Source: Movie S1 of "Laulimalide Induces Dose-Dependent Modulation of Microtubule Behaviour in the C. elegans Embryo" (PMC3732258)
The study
The authors make the eggshell of one-cell C. elegans embryos permeable by RNAi against perm-1 or ptr-2, add microtubule-binding drugs (laulimalide, paclitaxel or nocodazole) at chosen concentrations, and film the embryos around the first mitotic division to look for acute effects.

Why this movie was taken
It is the solvent control. A permeabilized embryo receives DMSO (5% final, the solvent for the drugs) with no drug. GFP-beta-tubulin (green) reports microtubules and mCherry-histone (red) reports chromatin. Single panel; spinning disc confocal, 60x objective, 5 planes 2 µm apart, shown as maximum projections, one stack about every 15 s. The printed clock appears to be min:s, from -01:22 to 07:51; in the drug movies zero is the moment of addition, and this is presumably the same here, though the caption does not say so. The paper's figures place posterior to the right; this is not stated for the movie. No scale bar is given.

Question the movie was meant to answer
Does adding the solvent alone to a permeabilized embryo affect its microtubules, chromosomes or first division, and if so how?

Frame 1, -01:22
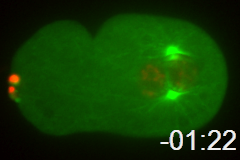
This is a one-cell C. elegans embryo in prophase, at pronuclear meeting. Polar bodies with mCherry-histone-bright chromatin, the discarded products of oocyte meiosis, sit at one end and mark it as anterior, which fits posterior lying to the right. The oocyte pronucleus has reached the sperm pronucleus in the posterior half, about three-quarters of the way along the embryo, a journey known to be driven by dynein along microtubules from the sperm-derived centrosomes. Those two centrosomes, bright with GFP-beta-tubulin, flank the junction of the pronuclei on an axis across the embryo, and their asters reach into the cytoplasm. Histone signal in patches and short threads, clearest in the anterior pronucleus, shows chromosomes condensing; tubulin is not yet massed among them, so no spindle has formed. The deep, mainly one-sided indentation, about two-fifths of the way from the anterior end, is most likely the pseudocleavage furrow, a transient actomyosin ingression, since chromosomes have not segregated.

Normally the pronuclei and centrosomes move to the centre and rotate onto the long axis; the nuclear envelopes then break down, and a spindle forms, shifts posteriorly and divides the cell unequally. Each step needs dynamic microtubules. If zero is the addition, this is the untreated baseline: permeabilization has not prevented meeting or aster growth, and the test is whether DMSO alone disturbs what follows.

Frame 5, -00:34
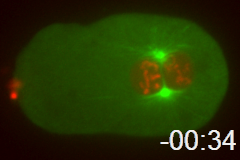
The embryo is relaxing its cortex and starting to centre the joined pronuclei. The indentation shallows steadily until it is nearly gone while the chromosomes stay inside their pronuclei, which supports the pseudocleavage reading; actomyosin contraction there is probably subsiding. The pronuclei and both centrosomes move anteriorly together by a small fraction of the embryo's length. One centrosome now leads slightly, tilting their axis by several degrees, perhaps the first hint of rotation. In other studies, dynein pulling on astral microtubules drives this centration.

Chromosome condensation has progressed: histone now marks thick, separate rods in the anterior pronucleus and shorter segments in the posterior one. Diffuse histone still fills both rounded pronuclei and tubulin has not invaded them, so the envelopes probably still hold. The abrupt early jump in histone and drop in overall tubulin signal coincide with a background shift, so they are probably an imaging change. All this precedes zero, so it remains presumed baseline.

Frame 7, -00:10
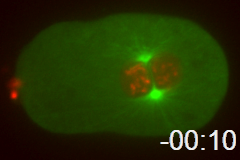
The embryo is now clearly rotating the joined pronuclei as it centres them. Both centrosomes and pronuclei advance anteriorly by nearly 6% of the embryo's length in 24 seconds, and the centrosome axis tilts from about 8° to about 16° off transverse, which supports the earlier hint of rotation. Centrosome spacing barely changes, so the complex turns as a unit rather than the poles separating. Astral microtubules fan from both centrosomes, and long ones run out from the trailing centrosome toward the cortex. Elsewhere, dynein pulling along such microtubules produces both movements, with the leading centrosome tending to go anterior; the forces themselves are not visible here.

The nuclear envelopes probably still hold, since diffuse histone fills both pronuclei. Tubulin does not mass around the chromosomes, but it is only faintly dimmer inside the pronuclei than outside, hardly so in the anterior one, so its exclusion is weak evidence in this projection. Changing rod and dot patterns of the condensed chromosomes may be movement through focus, so further condensation is uncertain. The pseudocleavage indentation keeps flattening. This is still before zero, so presumably without added DMSO.

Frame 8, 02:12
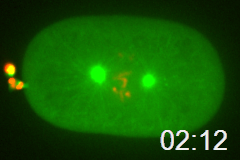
The embryo has completed centration and most of its rotation, broken down its pronuclear envelopes and entered prometaphase. The centrosomes now lie within about 10° of the long axis, with their midpoint near the cell centre. If the leading centrosome kept leading, it is now the anterior one. Diffuse histone and the tubulin-free nuclear outlines are gone, so tubulin can reach the chromosomes. These remain scattered rods and dots, some well off the axis, so congression is incomplete and no dense spindle fibres are visible yet.

The centrosomes sit roughly a third farther apart and look larger and brighter, consistent with mitotic maturation, although the whole tubulin channel is also brighter. Astral microtubules still radiate toward the cortex. The pseudocleavage indentation is gone and the embryo is slightly shorter, perhaps from cortical relaxation or a mild osmotic effect.

If DMSO entered at zero, about two minutes of solvent has neither collapsed the asters nor blocked these steps. Chromosome alignment is still untested.

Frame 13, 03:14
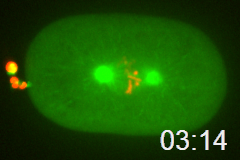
The embryo is in prometaphase and is gathering its chromosomes between the centrosomes, but has not yet formed a metaphase plate. The histone-marked rods keep changing arrangement, and the outlying groups on both flanks stay out until about 02:49. They then move inward, narrowing the chromosome cloud across the spindle axis by roughly a quarter. This fits kinetochores capturing microtubules and motors drawing chromosomes toward the equator, though kinetochore fibres are not resolved. Several rods still lie off the midplane, some toward the posterior centrosome, so attachments are probably still being made or corrected.

The centrosomes come slightly closer, by under a tenth, mostly by 02:37, and then hold their spacing, so this is congression without spindle elongation. New kinetochore attachments may be drawing the poles inward, but the centrosomes are too bright to place their centres exactly. The axis levels slightly to about 4° off the long axis, and there is little posterior shift once embryo drift is allowed for. The centrosomal tubulin haze broadens, suggesting continued microtubule nucleation, and astral microtubules still reach toward the cortex.

If DMSO entered at zero, chromosome movement continues after three minutes of it; full alignment and segregation remain untested.

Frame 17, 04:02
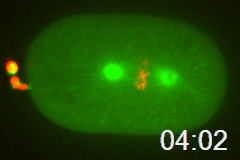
The embryo is now displacing its spindle toward the posterior while it gathers the chromosomes into a rough plate. Against a fixed embryo outline, the spindle midpoint moves posteriorly by about 6% of embryo length, and the histone-marked chromosomes travel with it. The posterior centrosome moves first, lengthening the spindle by about a tenth; the anterior one then follows, and both move fastest in the last 12 seconds. In other work, cortical dynein held by GPR-1/2 and LIN-5 pulls harder on posterior astral microtubules, and that bias probably acts here. It is too early for anaphase, because the chromosomes remain one group.

The chromosome cloud narrows along the spindle axis by roughly a third, though rods still protrude, so alignment is advanced but incomplete. GFP-beta-tubulin around the posterior centrosome appears as a ring with a dimmer core from about 03:26 to 03:38 onward, probably microtubules surrounding enlarged pericentriolar material, although focus may contribute. The anterior centrosome is too bright in the display to show whether it is hollow too, so the ring is not evidence of a difference between the poles.

If DMSO entered at zero, the embryo still positions its spindle asymmetrically after four minutes of it.

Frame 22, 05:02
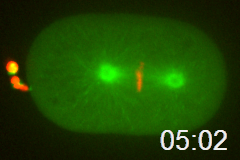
The embryo completes chromosome alignment and reaches metaphase. Histone-marked rods still protrude at 04:26, but by 04:38 most lie in one narrow plate, with fainter histone at one edge, perhaps lagging or out-of-focus chromosomes. This suggests mostly bioriented attachments balancing pole-directed pulls. Tubulin haze now extends from both poles toward the plate. It stays single at 05:02, so no sister separation is visible.

The spindle lengthens steadily after 04:14, by nearly a quarter, first through posterior centrosome movement. Its midpoint shifts posteriorly by about 3% of embryo length until 04:38, then largely returns. From 04:38, the axis swings about 10° one way and back, with the posterior pole moving most. In other work, such rocking reflects cortical dynein pulling on dynamic astral microtubules, stronger posteriorly; 12-second sampling may miss swings.

The posterior ring fills in at 04:38, then reappears, so brightness or focus affects it. If DMSO entered at zero, alignment succeeds after five minutes of it.

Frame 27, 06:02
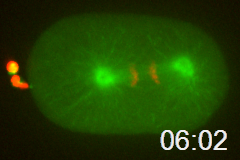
The embryo has entered anaphase and is pulling sister chromatids apart. The plate broadens at 05:14 and is two parallel histone-marked bands by 05:26, so cohesin was probably cleaved by separase around then. The bands reach about 10% of embryo length apart by 06:02, without obvious chromatin bridges.

The spindle lengthens by nearly a fifth, accounting for roughly two-thirds of the separation, with modest shortening between poles and chromosomes. The posterior pole makes most of the outward movement, while the axis reverses tilt in every frame, reaching about 10° either way. The posterior pole swings about three times as far as the anterior one. This fits the posterior-biased dynein pulling; 12-second sampling cannot fix the true period. Its dimming at 05:14 and 05:38 probably reflects leaving focus. By 06:02 its tubulin mass is elongated, perhaps stretched by these pulls.

No cleavage furrow is visible yet. If DMSO entered at zero, segregation and vigorous rocking proceed after six minutes of it.

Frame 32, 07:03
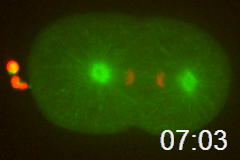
The embryo has reached late anaphase and is starting cytokinesis. A shallow furrow appears on one flank by 06:39 and deepens; the opposite flank indents more weakly by 07:03. This one-sided start probably reflects uneven actomyosin ring contraction, signalled by the asters and spindle midzone. The furrow lies just posterior of mid-embryo, so the anterior daughter should be larger.

The histone-marked sister sets move from about 10% to 15% of embryo length apart without visible bridges. The spindle lengthens by about a tenth, accounting for most of this, while pole-to-chromosome distances hardly change: anaphase B now dominates. Faint midzone tubulin is visible between the sets around 06:27 to 06:39.

Rocking weakens from a roughly 15° swing to about 6°, as expected when pulling eases, although sparse sampling limits this. The posterior centrosome becomes elongated across the axis, probably drawn out by cortical pulling.

If DMSO entered at zero, furrow initiation also proceeds after seven minutes of it; completion is untested.

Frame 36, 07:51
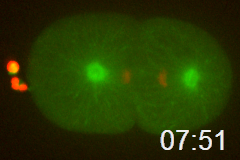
The embryo is in late anaphase, probably nearing telophase, and its cytokinetic furrow continues to ingress from one side. The deeper flank sharpens from a broad notch into a narrow cleft by 07:27 to 07:39, as actomyosin contraction presumably draws the membranes inward; the opposite flank deepens only slightly. Projection hides the furrow's true depth.

Sister chromatids separate from about 15% to 18% of embryo length. The spindle lengthens by roughly 8% and pole-to-chromosome distances hardly change, so anaphase B continues, now with the anterior pole moving at least as far as the posterior. Rocking stays small, at about 2° to 5°, and astral microtubules still fan widely. Both histone sets fade while the polar bodies stay bright, perhaps early decondensation, though bleaching, focus or polar-body saturation could contribute.

The recording ends before cytokinesis completes or nuclei re-form. If DMSO entered at zero, it caused no obvious defect in microtubules, segregation or asymmetric furrowing over nearly eight minutes; subtle slowing would need an untreated comparison.

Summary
The one-cell embryo uses centrosome-nucleated microtubules to position its nuclei, build a spindle and direct unequal division. At -01:22 the pronuclei have met posteriorly, with chromosomes condensing. By -00:10 the joined complex is moving anteriorly and rotating, while the presumed pseudocleavage furrow relaxes. By 02:12 the pronuclear envelopes have broken down and the spindle axis lies nearly lengthwise. Chromosomes gather from 02:12, and the spindle shifts posteriorly by 04:02; most chromosomes are aligned by 04:38. Sister chromatids are separate by 05:26, and by 06:02 the posterior pole is swinging strongly. Spindle elongation does most of the separating. A furrow appears by 06:39, just posterior of mid-embryo, and is deeper but incomplete at 07:51. In other work, cortical dynein recruited by GPR-1/2 and LIN-5 pulls harder on posterior astral microtubules; the posterior displacement and rocking here fit that model, though force and dynein are not seen.

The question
The movie answers this partly. If DMSO entered at zero, it caused no gross defect. Asters persist at 04:02, 06:02 and 07:51; chromosomes align by 04:38 and separate without visible bridges at 06:02; and an off-centre furrow ingresses by 07:51. The -01:22 and -00:10 frames provide this embryo's presumed baseline. The companion drug movies, whose captions place addition at zero, also have a recording gap after about -00:10, which supports the same zero here. They show that this setup can reveal acute effects: tubulin aggregates by 00:52 in 100 nM paclitaxel, and chromosomes stay unaligned and centrosomes drift together in 100 nM nocodazole. The movie cannot exclude small changes in microtubule dynamics or mitotic timing, because it shows one embryo, no untreated comparison and sparse sampling. It has no frames between -00:10 and 02:12, so brief early effects and envelope breakdown itself are missed. Solvent entry is not visible, and cytokinesis does not finish.

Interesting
1. The posterior centrosome is stretched obliquely at 06:02, is rounder again at 06:15, and lies flattened across the axis in most frames from 06:39 to 07:51, while the anterior one stays rounder. Both become hollow rings of tubulin once neither is saturated, so only the flattening differs. In normal embryos the anterior centrosome stays spherical in telophase while microtubule pulling flattens the posterior one (PMC13643532), so DMSO seems to leave this asymmetry intact. Confidence is moderate, since focus contributes. Test: measure flattening with and without GPR-1/2 depletion, using a pericentriolar marker that does not itself block flattening, as some GFP-tagged SPD-5 alleles do (PMC13643532).

2. The cytokinetic furrow cuts deeper on one flank, apparently opposite the deepest early indentation, although the embryo could have rolled during the gap around zero. One side of the ring commonly leads in normal zygotes, a bias that depends on anillin (PMC12013513); a link to the earlier furrow is speculative. The uneven ingression itself is clear. Test: image NMY-2 across many embryos, end-on, and deplete anillin (ANI-1).

3. The embryo is about 5% shorter at 02:12 than at -00:10 and about 10% shorter by 06:02, then regains roughly half of this as it divides; its anterior edge withdraws from most of the polar-body material. The companion nocodazole and 50 nM laulimalide embryos shorten by 8% to 9% across the same gap, although 100 nM paclitaxel does not, so a normal spindle is not needed. Osmotic water loss on changing the medium is plausible; cortical relaxation could contribute, and confidence in the cause is low, because slight shortening precedes zero. Test: measure volume after DMSO, plain medium or osmolarity-matched medium, in permeabilized and intact embryos.

